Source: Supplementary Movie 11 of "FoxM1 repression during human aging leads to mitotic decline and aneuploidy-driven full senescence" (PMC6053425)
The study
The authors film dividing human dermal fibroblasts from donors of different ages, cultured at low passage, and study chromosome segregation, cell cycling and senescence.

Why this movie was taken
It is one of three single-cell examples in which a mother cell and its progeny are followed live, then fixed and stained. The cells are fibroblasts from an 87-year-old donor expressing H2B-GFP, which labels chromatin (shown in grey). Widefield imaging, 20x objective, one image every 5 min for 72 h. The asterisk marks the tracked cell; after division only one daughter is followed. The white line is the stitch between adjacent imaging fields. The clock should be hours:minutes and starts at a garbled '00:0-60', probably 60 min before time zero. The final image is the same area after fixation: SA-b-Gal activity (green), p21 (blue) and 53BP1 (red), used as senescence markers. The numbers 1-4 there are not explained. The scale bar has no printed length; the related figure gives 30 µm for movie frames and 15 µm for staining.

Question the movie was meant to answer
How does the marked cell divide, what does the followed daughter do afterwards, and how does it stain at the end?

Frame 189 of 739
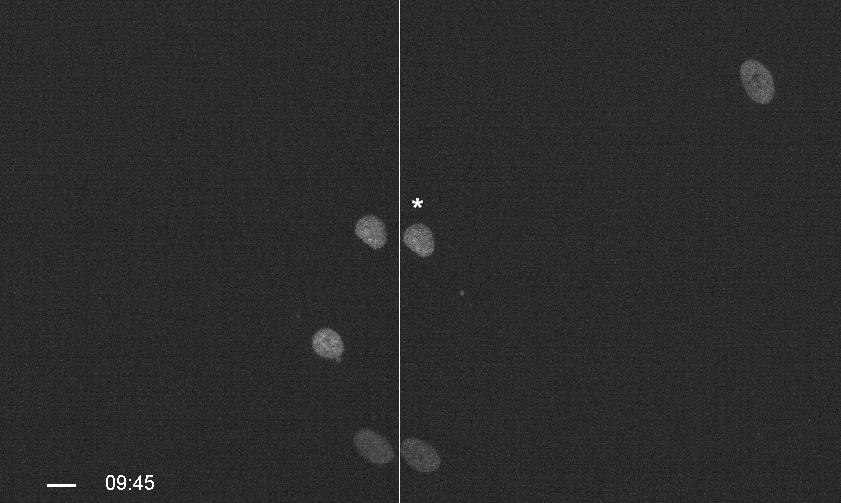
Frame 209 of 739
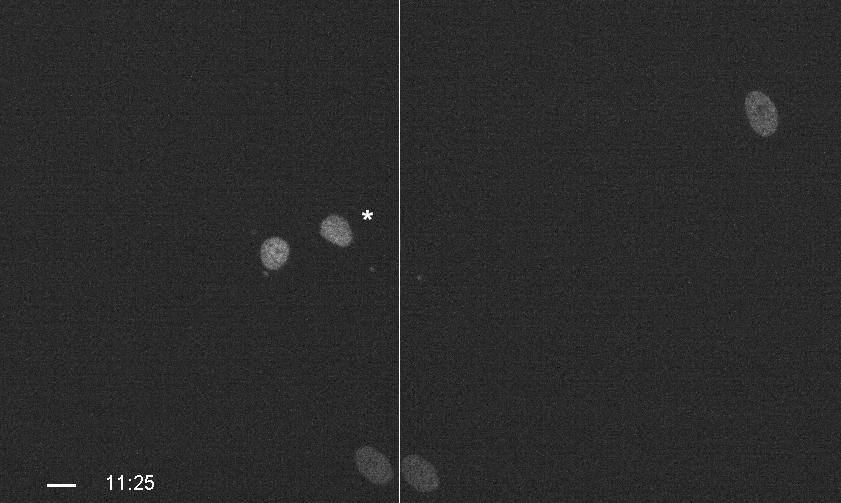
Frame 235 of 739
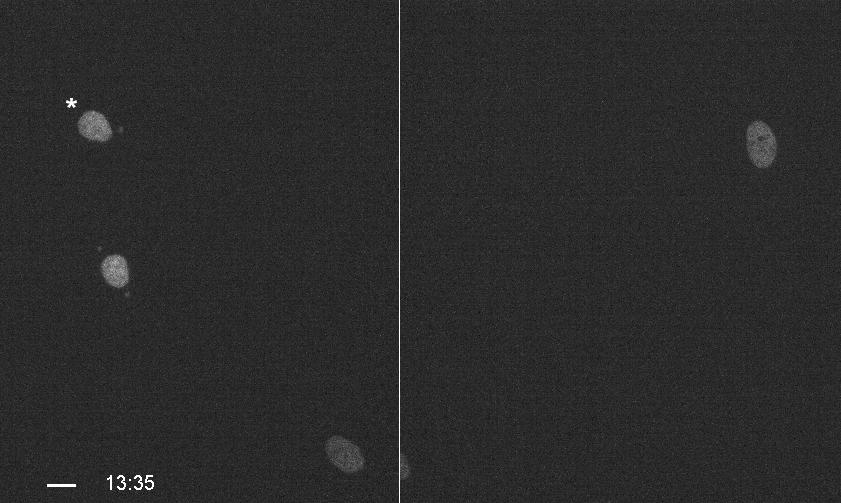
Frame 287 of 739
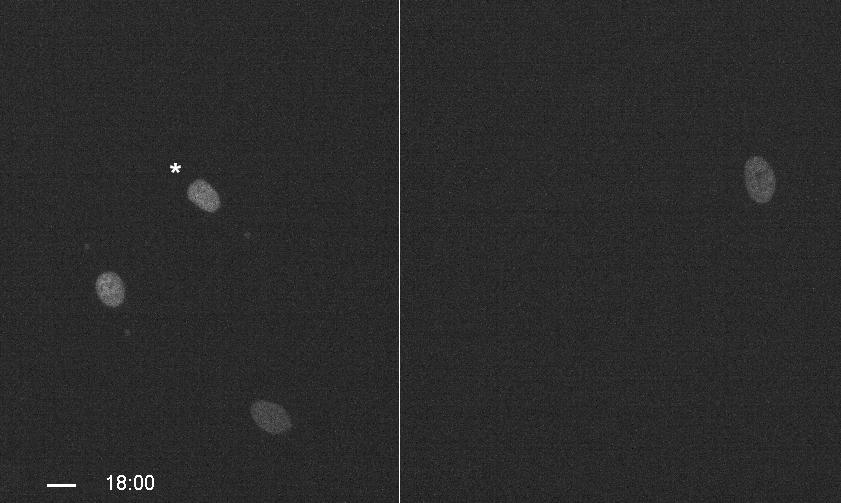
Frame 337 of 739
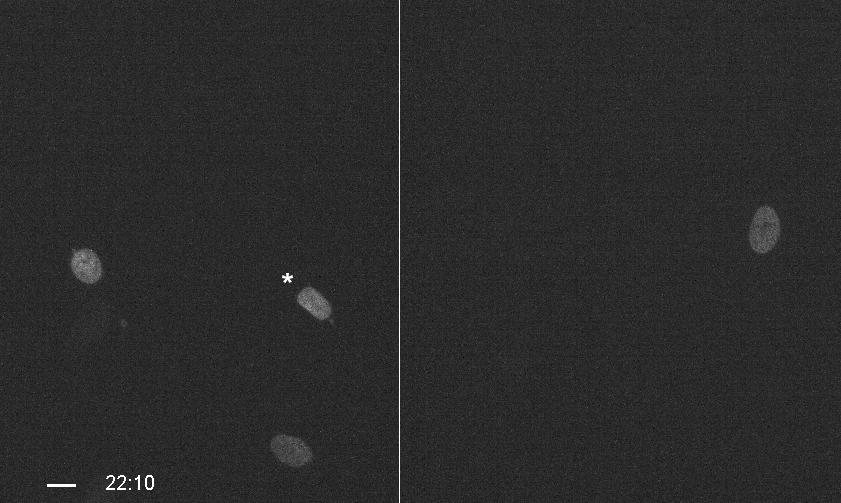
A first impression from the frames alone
The micronucleus stays on one side of the nucleus for about 42 h, through several reversals of migration. Seen: until about 7.5 h the small chromatin body moves around the nuclear edge. Once it detaches, every sampled frame from 9:15 to 50:40 shows it on the same side of the nucleus, facing the original neighbour's side of the dish. It therefore trails in the first migration, leads after the turn, trails again in the retreat near 37-39 h and leads once more. Its bearing only swings slowly, from obliquely behind to slightly past level, and even when the gap closes it never passes to the other side. Established: spread fibroblasts have processes joined by a perinuclear region largely filled by a flattened nucleus. Inference: the body may be confined to one cell process with the main nucleus acting as a barrier. Front and rear would then be swapped functionally while the same two processes persist. The notes treat leading and trailing as separate episodes, but one fixed cytoplasmic address explains both.

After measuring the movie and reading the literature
Stray chromatin body stays on one nuclear side
In the one old-donor skin cell that could be tested, a small stray packet of chromatin stayed on the same side of the nucleus for 43 hours while the cell reversed direction three or four times, but slow chance drift could also explain why it never switched sides.

The decisive test of the proposed mechanism did not succeed. Random walks built from the measured bearing steps stayed within the observed sector in 54-80% of runs, so this movie does not show that the micronucleus is confined by anything more than slow movement. What follows concerns 1 of 1 followed cell.

When chromatin is mis-segregated, the leftover can form a micronucleus. The first reader claimed that here it stays on one side of the nucleus regardless of migration, perhaps because the nucleus blocks passage between two processes.

Seen. The observation holds. I tracked the nucleus in 259 of 259 decoded samples from 07:35 to 50:40 and the micronucleus in 247. In 0 of 247 was it on the opposite side: its bearing ran from -18 to +83 degrees, right to down. Meanwhile the body trailed, led for many hours, trailed at about 36-39 h and led again. The tracker lost it at the closest approach, frames 489-505, but zoomed views show a bump on the lower-right rim. Sampling was every 10 min. Before 07:35 it wandered around the rim as far as the left edge, and near contact its bearing changed quickly, so it does not always 'swing slowly'.

The body is mobile and independent: near 29 h it was 5.8 nuclear lengths away, having travelled while the nucleus hardly moved, and the gap later closed. Late nuclear rotation left its bearing unchanged.

Repeats. The one sister carries two micronuclei that wander and then settle on opposite sides, but it barely migrated. Of three other movies opened, none gives a test.

Inferred. The simplest reading is a long, two-ended cell in which the body slides within one process. For most of frames 237-470 it lay near the nuclear long axis; after frame 475 it did not, which weakens this. The fixed image shows an elongated cell, but only at the end. The random-walk null is lenient, since distant bodies change bearing slowly, yet there were only about three close approaches. No live membrane, centrosome or microtubule signal separates barrier, motor-based positioning and drift.

The paper shows this cell in Fig. 7h, with the body lower right or right from 8 to 48 h, only as a mark of mis-segregation; text and supplements, as searched, do not discuss position. The nearest paper opened, PMC7502055, follows micronucleus fate over 96 h. What remains new is one cell's record of side and distance.

Verdict: a real behaviour in one cell, with an ordinary geometric or drift explanation. Scoring side-switches per approach in many membrane-labelled cells would decide.

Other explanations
1. Slow angular drift, no barrier: not excluded; 54-80% of surrogates stay in the span. That null is lenient, as distant bodies make small steps. About 25%.
2. Microtubule- or centrosome-linked positioning: compatible with the sustained outward and return runs; untested, no marker. About 8%; could coexist with the best explanation.
3. Physical tether to the nucleus: could hold a side and explain returns. Against: distance to 5.8 nuclear lengths, no visible thread at this sensitivity, bearing not following nuclear rotation. About 4%.
4. Body outside the cell or in a neighbour: against are continuous tracking, repeated return to the nucleus and the final fixed panel with the MN beside the nucleus; no live membrane, so not formally excluded near 29 h. About 2%.
5. Artefact (stitch duplicate, wrong spot, unseen switch between samples): overlap corrected, motion smooth, closest pass viewed at 10 min. Crossing and re-crossing within 10 min very unlikely. About 1%.

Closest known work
Nearest opened: PMC7502055 (passages), HeLa H2B-GFP micronuclei filmed for 96 h at 10 min. Same: long live tracking, and most micronuclei persist. Different: scores fate; the passages returned give no position or mobility. Left as new: only the hour-by-hour record, in one fibroblast, of side and distance through migration reversals.
PMC2851613 (passages opened): HeLa H2B-GFP time-lapse, micronuclei stably kept for up to a cycle; passages returned give no side or distance.
Not opened, abstracts only: PMC9968706 (micronucleus fate); PMC7463699 (fibroblast front-rear polarity, nucleus at the rear, no micronuclei); PMC8963884 (nucleus-Golgi axis aligns with migration); PMC10559310 (DNA containers away from the nucleus).
Nine searches in all gave no direct match; the index covers only titles and abstracts of open papers, so absence is weak evidence.

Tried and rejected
Came out against the barrier idea: bearing-step surrogates with blocks of 1, 6 and 18 samples stayed within the observed span in 80%, 54% and 58% of runs. Also against a simple version: nuclear axis and MN bearing part company after frame 475, and the MN wandered round the rim before frame 163.
Rejected: stitch duplicate (offset measured and corrected), wrong spot (continuous track, checked by eye on contact sheets), hidden switch at closest approach (frames 489-505 viewed), rigid attachment to the nucleus. The first tracker lost the spot in the largest excursion and the fast retreat; a path-finding tracker recovered all but 12 samples. No speeds in micrometres, because the scale bars conflict.

